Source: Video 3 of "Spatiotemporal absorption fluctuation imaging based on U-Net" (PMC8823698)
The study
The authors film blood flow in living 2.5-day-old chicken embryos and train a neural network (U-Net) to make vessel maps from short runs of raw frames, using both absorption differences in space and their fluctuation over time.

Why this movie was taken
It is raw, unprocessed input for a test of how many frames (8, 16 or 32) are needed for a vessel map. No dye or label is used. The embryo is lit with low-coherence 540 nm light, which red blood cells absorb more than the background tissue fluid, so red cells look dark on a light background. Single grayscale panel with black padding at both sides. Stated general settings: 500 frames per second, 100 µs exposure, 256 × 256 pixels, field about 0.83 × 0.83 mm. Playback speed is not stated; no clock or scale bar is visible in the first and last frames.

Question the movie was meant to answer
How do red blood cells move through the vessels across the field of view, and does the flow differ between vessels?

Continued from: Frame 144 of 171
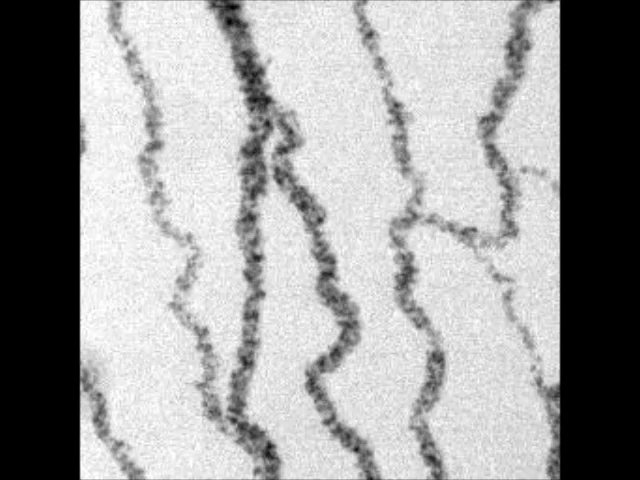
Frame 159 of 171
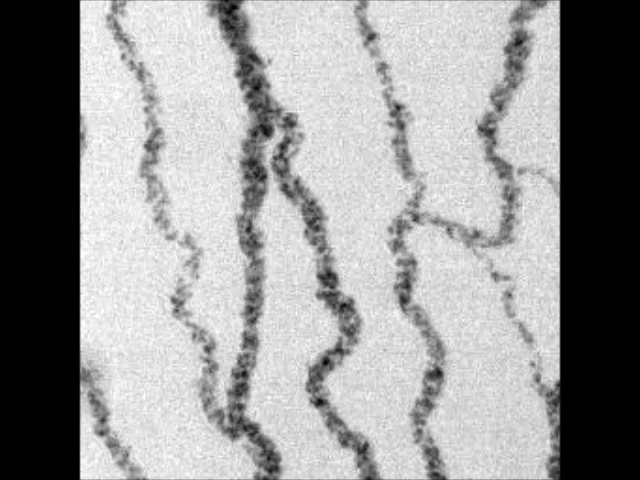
The embryo's circulation passes through another lull and into its sixth pulse. Red cells are slowest near frame 149, then accelerate about fivefold to a peak at the end of the interval, 28 frames after the previous peak. Trunk cells cover nearly 50 µm in all.

Below the bridge, a dark group of red cells past the first turn advances about three diameters, while the dense group behind it barely moves until around frame 154 and then slides into that turn. A cell-poor stretch now separates them, so uneven spacing persists as blood is carried along. Cells in the winding vessel likewise creep before moving clearly around its bends. The shared timing is that of rising driving pressure, as in each earlier beat.

The bridge now carries a thin, nearly continuous file from the dense vessel to the thinner one, so cell entry has recovered. At the lower confluence, slender-vessel cells meet the trunk's stream. The thinnest branch's cells move toward the bridge by about 3 to 7 µm, mostly in the last few frames.

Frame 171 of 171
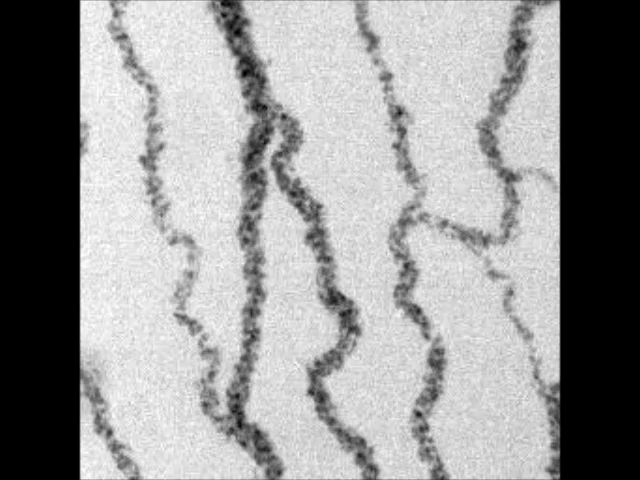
The embryo's movie ends as its sixth pulse fades. Trunk cells travel about 60 µm over these twelve frames, yet their step falls to less than half. The dense red-cell group entering the winding vessel's wide bend advances three to four diameters in shortening steps.

Below the bridge, the dense group leaves the first turn and its front moves about five diameters. The sparse cells ahead pass downstream, and the cell-poor stretch shrinks to a narrow break. Cells in one stream probably travel unequally, with those near the wall lagging, so gaps change length as they are carried.

The bridge fills more densely from the dense vessel's side, while the slender vessel delivers only a thin file through its second sharp bend. The thinnest branch's cells complete one more step toward the bridge, of 5 to 10 µm.

Flow therefore differs in speed much more than in timing. The trunk, its outflow and the bridge carry cells about 100 to 115 µm per beat, the winding and slender vessels 80 to 90 µm, the dense vessel about 50 µm, the thinner vessel about 20 µm and the thinnest branch 10 to 20 µm, while every vessel quickens on the same beat.

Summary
The embryo's heart drives haemoglobin-rich red cells through a connected vessel network, probably the yolk-sac plexus, in six regular pulses. Flow is fastest near frames 19, 47, 76, 103, 131 and 159, about 28 frames apart, and slowest near frames 8, 37, 64, 94, 122 and 149. Trunk cells move four to five times faster at the peaks than in the lulls, and the through-going vessels rise and fall together without reversing.

The trunk supplies the winding vessel at the fork, then receives the slender vessel at its lower confluence. The bridge drains the dense vessel into the stretch below the thinner vessel. The thinnest branch is not stalled: its cells step from the field-edge vessel toward the bridge with every pulse and almost stop between pulses. Plasma gaps form, travel and close in lumens that keep their course and width.

Twenty-eight frames at 500 frames per second would be 56 ms, far too short for a beat in an embryo whose heart probably beats 75 to 110 times a minute [PMC4019654]. The played frames are probably spaced some 20 to 28 ms apart, making the movie about 3 to 5 s long, although its true timing is not stated.

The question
The movie answers it. Red cells advance in pulsed, uneven streams that split at the fork and merge at the confluence, the bridge's outlet and the branch's junction with the bridge. Flow clearly differs between vessels. Per beat, cells travel about 110 µm in the trunk and its outflow, 100 µm in the bridge, 90 µm in the winding vessel, just over 80 µm in the slender vessel and below the bridge, 50 µm in the dense vessel, 20 µm in the thinner vessel and 10 to 20 µm in the thinnest branch. With the heart rates above, trunk flow averages about 0.15 to 0.2 mm/s and peaks near 0.25 to 0.35 mm/s; these absolute speeds depend on the assumed heart rate and the stated field, while the ranking does not depend on the heart rate. Cell supply also differs: the trunk stays densely filled, while the slender vessel and bridge carry frequent gaps.

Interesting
First, the thinnest branch joins two well-filled vessels yet carries cells at about a tenth of the trunk's pace, moving mainly when pressure is high (for example frames 14–23, 43–55 and 67–75). The pressures at its ends are probably nearly equal, or its narrow lumen resists cells. Low-flow links of this kind can be pruned in other embryos, but its fate here is a guess. I am confident of the pulsed motion and its direction. Re-imaging the same branch over hours, with flow measured each time, would test it.

Second, plasma gaps recur at the winding vessel's mouth (frames 48, 75, 144) and the bridge's entrance (28, 86, 134). They fall in different parts of the beat, so the pulse alone does not explain them. In microchannel networks, branches with less flow tend to receive disproportionately few red cells [PMC6941945], and a similar uneven sharing could occur here. I am confident of the gaps, less so of the cause. Tracking labelled cells and plasma separately upstream and downstream would test it.

Third, the bridge carries cells about five times faster than the thinner vessel it joins, so it probably supplies most of the blood below that junction. A connecting link has thus become a main feed, perhaps because remodelling is redirecting flow. I am confident of the speeds and less so of the volumes, because vessel depth is unknown; imaging in depth would settle it.

